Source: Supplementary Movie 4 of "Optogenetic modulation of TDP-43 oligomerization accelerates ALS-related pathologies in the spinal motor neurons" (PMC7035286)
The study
The authors build a version of the ALS-related protein TDP-43 carrying a light-responsive module, express it in transparent zebrafish, and test what blue light does to the protein and to motor neurons.

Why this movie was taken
It tests the light-responsive module alone, without TDP-43, in living motor neurons. The embryo is Tg[SAIG213A] Tg[UAS:mRFP1-CRY2olig], kept in the dark until about 30 h post-fertilization. The Gal4 driver expresses the red fluorescent protein mRFP1 fused to CRY2olig, a point mutant of the plant blue-light receptor cryptochrome 2, in caudal primary motor neurons (CaPs). Single grayscale panel, lateral view: CaP somas lie in the spinal cord and their axons extend ventrally; brightness presumably reports mRFP1-CRY2olig. Blue light was given by confocal laser scanning from 0 to 30 min, marked by a blue dot. The printed clock runs from 0 to 100 min. Frame interval and scale are not stated.

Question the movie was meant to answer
Does the distribution of mRFP1-CRY2olig in somas and axons differ between the periods with and without blue light, and if so how, where and when?

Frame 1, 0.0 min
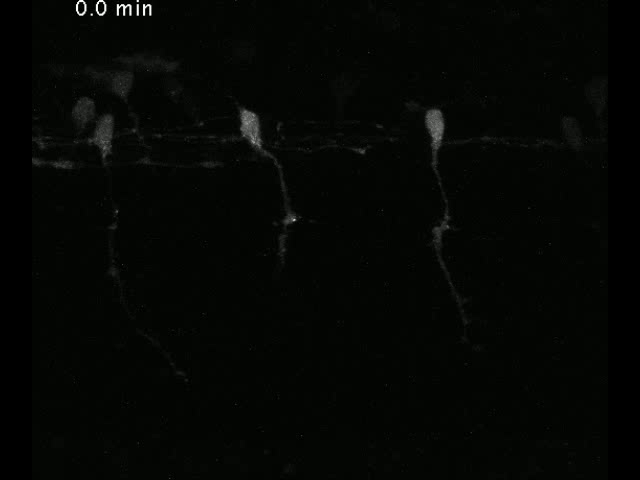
Three caudal primary motor neurons, one per neighbouring segment, hold mRFP1-CRY2olig in what looks like its dispersed, dark-adapted state. Each soma sits in the ventral spinal cord and sends a single axon out toward the ventral muscle. The axons thicken or bear short side processes partway down, probably at the choice point near the horizontal myoseptum, where CaP axons are known to pause before growing on. Two reach well beyond it, while the middle one fades soon after. Fainter somas and longitudinal processes in the cord probably belong to other Gal4-expressing neurons.

CRY2 binds a flavin that absorbs blue light, and the olig mutation strengthens the self-association that follows. In cultured cells, such clusters form within minutes and dissolve over tens of minutes in the dark. With no TDP-43 attached, the movie asks whether the module alone clusters in neurons, and whether it lets go afterwards.

The somas are filled evenly, with no dark nucleus, so the fusion probably occupies both nucleus and cytoplasm, and the axons carry a dim, mostly continuous signal. A bright spot at the middle axon's choice point, and weaker spots partway down the left and right axons, could be local swellings or pre-existing accumulations, so later puncta must be judged against them.

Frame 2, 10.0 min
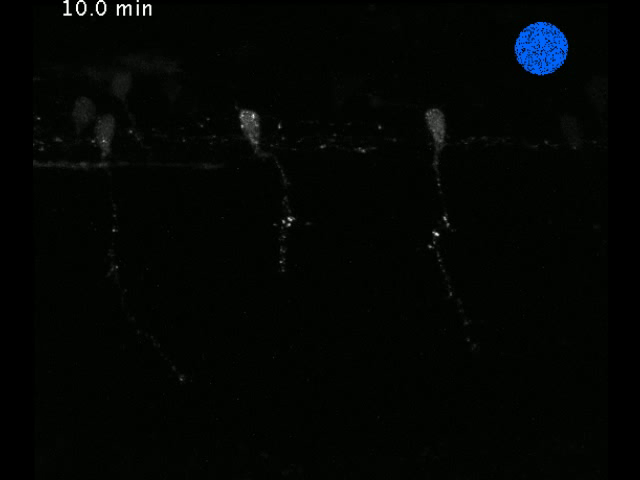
Within 10 minutes of blue light, mRFP1-CRY2olig has gone from dispersed to clustered in all three CaPs, most clearly in their axons, so the module self-associates in neurons without TDP-43. The continuous axonal signal has broken into puncta along most of its length, with dim gaps between them, as expected if clusters draw in the surrounding soluble protein. The thicker stretch just below the middle and right somas is still mostly continuous. The fine longitudinal processes of the cord are punctate too, but a thicker one running just below the left soma remains smooth. Axon beading from injury could look similar, but the axons keep their course and reach, and the change spans all three cells, which favours protein clustering.

The largest axonal clusters lie at the middle and right choice points, including several at the right one that far outshine the weak spot present before, probably because these wider regions hold more protein. The somas lag: the middle one has distinct bright foci over a diffuse haze, while the left and right are only faintly granular. Nuclear and cytoplasmic clusters cannot be separated here. The faintest somas stay even, consistent with concentration-dependent assembly. Somas look roughly a third dimmer than before, but so do the unclustered ones, so dimming alone does not show depletion of soluble protein.

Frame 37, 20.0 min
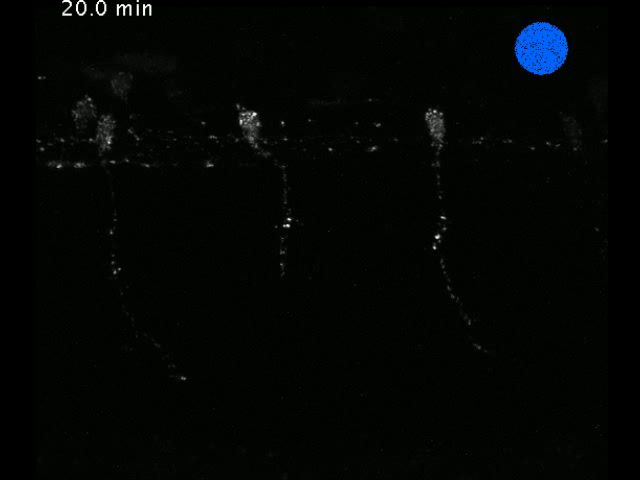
With blue light continuing, mRFP1-CRY2olig clustering deepens in the somas, which had lagged behind the axons. All three CaP somas now hold distinct foci, brightest at the dorsal end of the middle and right cells, and the haze between them has thinned relative to the foci, as expected if clusters keep recruiting soluble protein and perhaps merge. Part of the lag may be optical, since small early clusters blur together in a thick soma.

The faint neighbouring somas have now turned granular too, so lower expression probably slows assembly rather than preventing it. In cultured cells the speed and extent of CRY2 clustering likewise rise with its concentration (PMC5482817). The longitudinal process running just below the left soma, still smooth at 10 minutes, has also broken into bright, separated puncta, and the thick first stretch of the right axon is fragmenting.

CaP axon puncta persist, with fewer, more compact clusters at the middle choice point, suggesting coarsening or local movement. The axons keep their course, and the right tip reaches slightly farther, possibly through growth, so nothing suggests degeneration.

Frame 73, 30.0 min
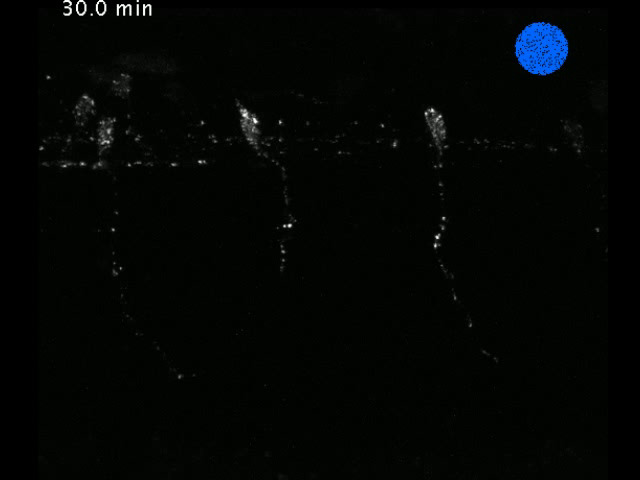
By the end of the blue-light period, mRFP1-CRY2olig clusters are still gathering protein, but mainly by enlarging what already exists. In the left and right CaP somas the brightest foci have gained roughly half again in intensity since 20 minutes, while the number of foci has hardly changed, which fits growth and merging more than new nucleation. The left and right CaP axons now carry sharper, more widely spaced puncta with little signal between them, most clearly along the distal right axon. This fits continued depletion of the soluble pool plus some merging or movement of clusters. The main choice-point clusters stay roughly in place, perhaps because they are too large to move easily.

The fainter somas have become more distinctly granular, supporting slower assembly at low expression. Foci line the edge of the right soma, perhaps in cytoplasm around a nucleus, but this is unproven. The middle and right somas look narrower, through shape change or a slight shift in viewing depth.

The right axon tip reaches a little farther, and faint puncta appear just beyond the left one, so clustering has not visibly halted growth. This is the baseline for testing reversal in the dark.

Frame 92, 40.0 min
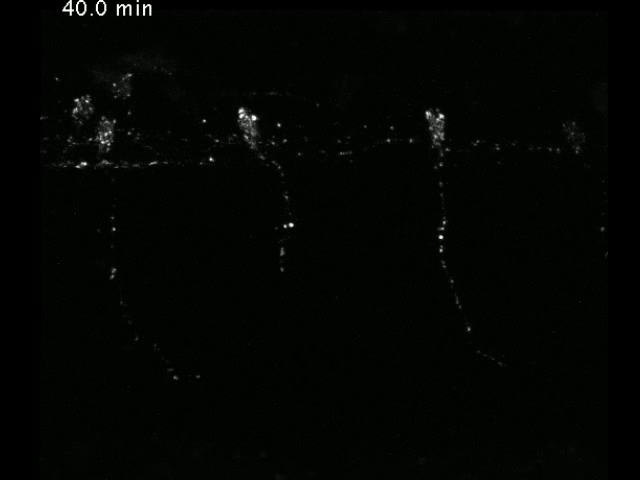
The blue light is now off, yet the mRFP1-CRY2olig clusters have not visibly dissolved after up to 10 minutes in the dark. In cultured cells CRY2olig takes tens of minutes to revert, so many molecules are probably still active, and multiple contacts would hold a cluster together while single bonds fail.

Clusters are still reorganizing. The middle and right somas carry coarser foci at their dorsal ends, only slightly brighter overall than at light-off, so the CaPs are close to a maximum. The weakly expressing somas are still gaining contrast: the brighter soma beside the left CaP now holds a few large, intense foci in place of finer grains. Clustering that continues after light-off fits surviving active molecules meeting and merging, although a small depth change could sharpen them too. In the right axon, the staggered choice-point clusters now lie almost in line, one of them round and bright, which suggests merging or short-range movement, although a slight straightening of the axon also contributes. The middle axon's paired cluster stays put.

Faint signal links some puncta in the right axon and the cord processes. This could be early release of soluble protein, but a small focus change could produce it too. The right axon tip again reaches slightly farther, consistent with continued growth.

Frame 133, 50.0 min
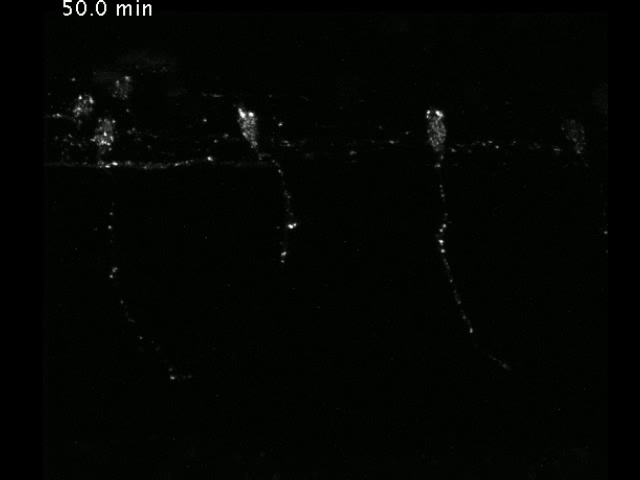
Release of mRFP1-CRY2olig from clusters is only beginning, up to 20 minutes after blue light ended, and it shows in processes before CaP somas. The longitudinal process below the left soma, which was among the last structures to break up, shows it best: faint continuous signal again joins its puncta and continues past its last bright cluster toward the base of the middle axon. This fits CRY2olig reverting to its dark state and dispersing, although a focus shift may contribute. The newly visible stretch may have been there unseen while its protein was held in clusters, may have grown, or both.

The CaP somas remain about as clustered as at 40 minutes. The right soma looks fuller, with finer grains, but the haze between foci is no stronger relative to them, and large dorsal foci persist in the middle and right cells. A soma holds far more protein than a thin process, so its clusters probably take longer to shed enough to refill the gaps. The soma beside the left CaP has a little more haze.

Axonal recovery is uneven: the distal right axon has more signal between puncta, while the left remains beaded. The right choice-point clusters are smaller and staggered again, so the merging I suggested at 40 minutes was not lasting, or was only apparent.

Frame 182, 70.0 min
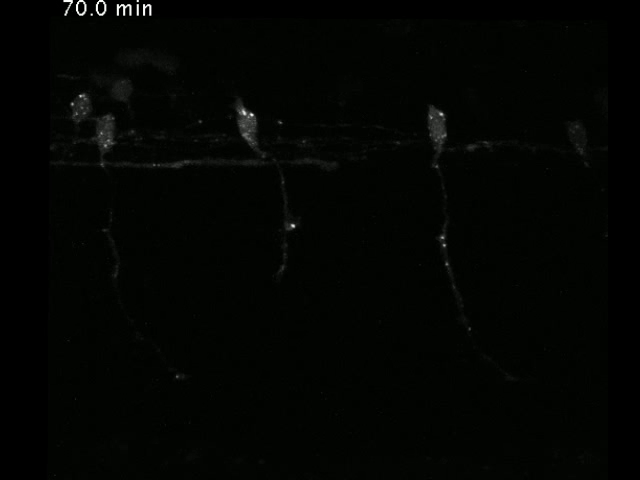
Most mRFP1-CRY2olig has now returned to the soluble pool, 40 minutes after blue light ended, so clustering of the module alone is largely reversible in these neurons. Diffuse signal rises between the foci as they shrink, which fits molecules reverting to the dark state and leaving clusters; bleaching or degradation alone would not refill the gaps. The CaP axons are dim but mostly continuous again, the left still the most uneven, and the process below the left soma is nearly smooth. This recovery along unbroken axons argues further against injury beading.

Dissolution follows cluster size better than expression. The weakly expressing soma above the left CaP, with small foci, was losing them by 60 minutes and is now even. Yet the soma beside the left CaP, also weaker than the CaPs, keeps several large foci, and the faintest, rightmost soma is still grainy. The left and right CaPs keep small foci and the middle one its large dorsal foci. The middle choice-point cluster also persists, but a bright spot was already there before light, so part of it may not be light-induced.

The longitudinal process has passed under the middle CaP axon by 60 minutes and now ends in a blunt, growth-cone-like tip well beyond it, having advanced since 50 minutes by about a third of the spacing between CaPs. Some of this may be refilling of a hidden tip. Refilling also reveals the middle axon beyond its last puncta, so its longer reach need not be growth.

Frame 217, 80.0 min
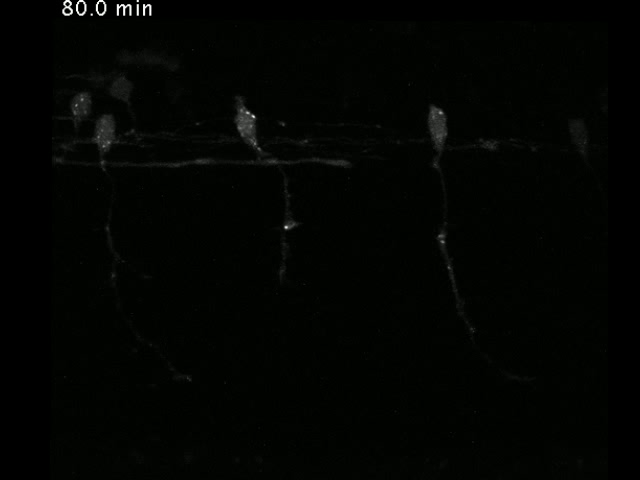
The small mRFP1-CRY2olig clusters are dissolving 50 minutes after blue light ended, leaving mainly the larger ones. The left CaP has lost most of its foci and looks smoother, and the right CaP keeps one clear dorsal focus. The soma beside the left CaP is slower, still holding a few distinct foci although it expresses less than the CaPs. The rightmost, weakly expressing soma is nearly even, and the process below the left soma has lost its remaining puncta. The left CaP axon can be followed almost without gaps, and the compact spot at its tip has spread out.

The middle soma still holds dorsal foci, now smaller. Its choice-point spot persists but sits closer to the shaft, probably carried along or moved with the remodelling side process, so it is not fixed in place.

The neurons keep growing: the longitudinal process and the right CaP tip both reach farther, and a faint side branch appears on the left axon. Refilling may have unmasked the thin branch and tip, but the blunt, already visible end of the longitudinal process more likely advanced, though less than in the interval before. Clustering therefore left no obvious lasting block to outgrowth.

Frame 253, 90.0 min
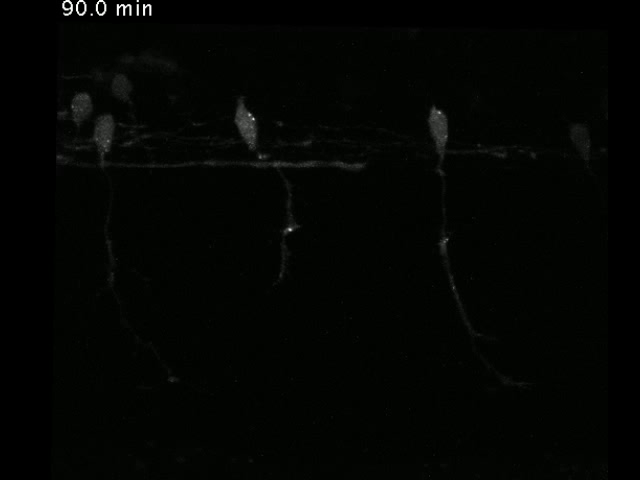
Sixty minutes after blue light ended, mRFP1-CRY2olig is close to its dispersed starting state, with only a few clusters resisting. The middle soma has lost its ventral grains and keeps two small dorsal foci in an otherwise fairly even cell. The right CaP keeps one clear dorsal focus, the left CaP a few small ventral ones, and the soma beside the left CaP has now lost all but one or two of its foci. The distal right axon has also smoothed as its puncta faded, consistent with continued dark reversion. The survivors descend from the largest clusters, which probably have the most protein to shed.

The middle choice-point spot stays compact but now sits nearer the side process, so it moves back and forth rather than being carried steadily. The right choice point still holds a few small puncta.

Outgrowth continues: the longitudinal process advances again relative to the somas, and a side branch is now clear on the distal right axon. The left axon tip is shorter and compact again, so its spreading at 80 minutes was probably growth-cone remodelling rather than cluster dissolution.

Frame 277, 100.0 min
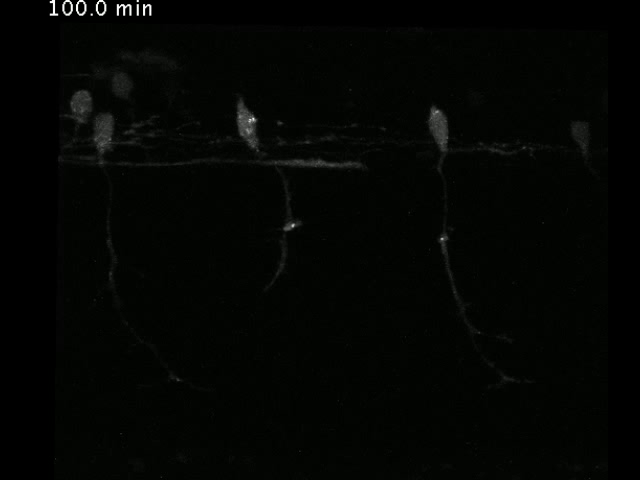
Seventy minutes into the dark, mRFP1-CRY2olig is largely dispersed again, so blue light clusters the module alone reversibly in both somas and axons. The left CaP and the weakly expressing somas are nearly even, the right CaP keeps only a small dorsal focus, and all three axons carry mostly continuous signal. If reversion follows the roughly 20-25 minute half-life reported in cultured cells, about a tenth of the molecules would still be active, which could sustain the last clusters.

The middle soma keeps its foci and looks patchy again, so the clearing I described at 90 minutes was incomplete or depended on viewing depth. Its choice-point spot now sits within the side process, and the right choice point retains one compact spot, brighter than the small puncta seen there 10 minutes earlier, perhaps because they came together or moved into focus.

The axons remain active: the middle tip extends as a smooth process, the right side branch lengthens, and thin processes spread from the left and right tips, probably growth-cone filopodia. The longitudinal process has paused. Reversible clustering thus leaves no visible degeneration over this period.

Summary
CRY2olig senses blue light through a bound flavin. Light promotes self-association, and dark reversion lets molecules separate. At 0 min, mRFP1-CRY2olig was mostly dispersed through three CaP somas and axons, apart from a bright spot at the middle choice point and weaker spots on the other axons. By 10 min of blue light, most of each axon had broken into puncta, while the somas were only starting to turn granular. By 20 min, distinct foci filled the CaP somas, and weakly expressing somas were following. Existing foci then brightened until the light ended at 30 min.

CaP foci levelled off from 30 to 50 min, while weakly expressing somas went on coarsening to 40 min in the dark. Diffuse signal began returning in thin processes by 50 min and in CaP somas by 60-70 min. Small clusters generally cleared first, probably because large clusters hold more molecules and contacts; low expression alone did not ensure early clearing. By 100 min, most protein was dispersed, with foci remaining in the middle soma, a small one in the right soma, and spots at the middle and right choice points. Axons stayed intact, and several extended or branched, so reversible clustering caused no visible degeneration.

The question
Yes, the distribution differs. Under blue light, mRFP1-CRY2olig moves from a diffuse pool into clusters in both somas and axons: 0 versus 10-20 min shows this. Axons become clearly punctate by 10 min, and somas by 20 min. After light-off, clusters persist at 40 min, start releasing protein in processes by 50 min while CaP somas stay clustered, and have mostly dispersed by 80-100 min. Reversal is therefore slower than assembly and incomplete at a few sites.

The movie answers this clearly for these cells. It answers only partly on mechanism and subcellular location: there is no unilluminated control, focus varies, and nuclear and cytoplasmic foci cannot be separated.

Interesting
1. Some clusters outlast the rest in the middle soma and at choice points. They could be slow-dissolving large assemblies, or protein held in another compartment such as lysosomes; in HeLa cells CRY2olig also gathers at nuclear speckles (PMC5482817), which might hold some soma foci. Persistence is clear, cause uncertain, especially as the middle choice-point spot preceded light. Longer dark imaging, FRAP, and lysosome and nuclear markers would help.

2. The longitudinal process below the somas extends past the middle axon between 50 and 90 min, fastest before 70 min, then pauses, and the right CaP gains a branch. Outgrowth seems to tolerate clustering. I am fairly confident of late growth, but not of its rate during light or soon after, when depleted soluble signal could hide thin tips. A separate membrane marker and unilluminated siblings would measure it.

3. Weakly expressing somas cluster later, as expected if concentration sets assembly, but they do not all clear earlier: one is even by 70 min, while the one beside the left CaP builds large foci and keeps several to 80 min. Cluster size may therefore govern lifetime more than expression does. I am moderately confident of the delay and unsure of the rest, since few cells and viewing depth limit the comparison. Measuring starting intensity and focus size against onset and decay in many cells, at matched light dose, would test it.

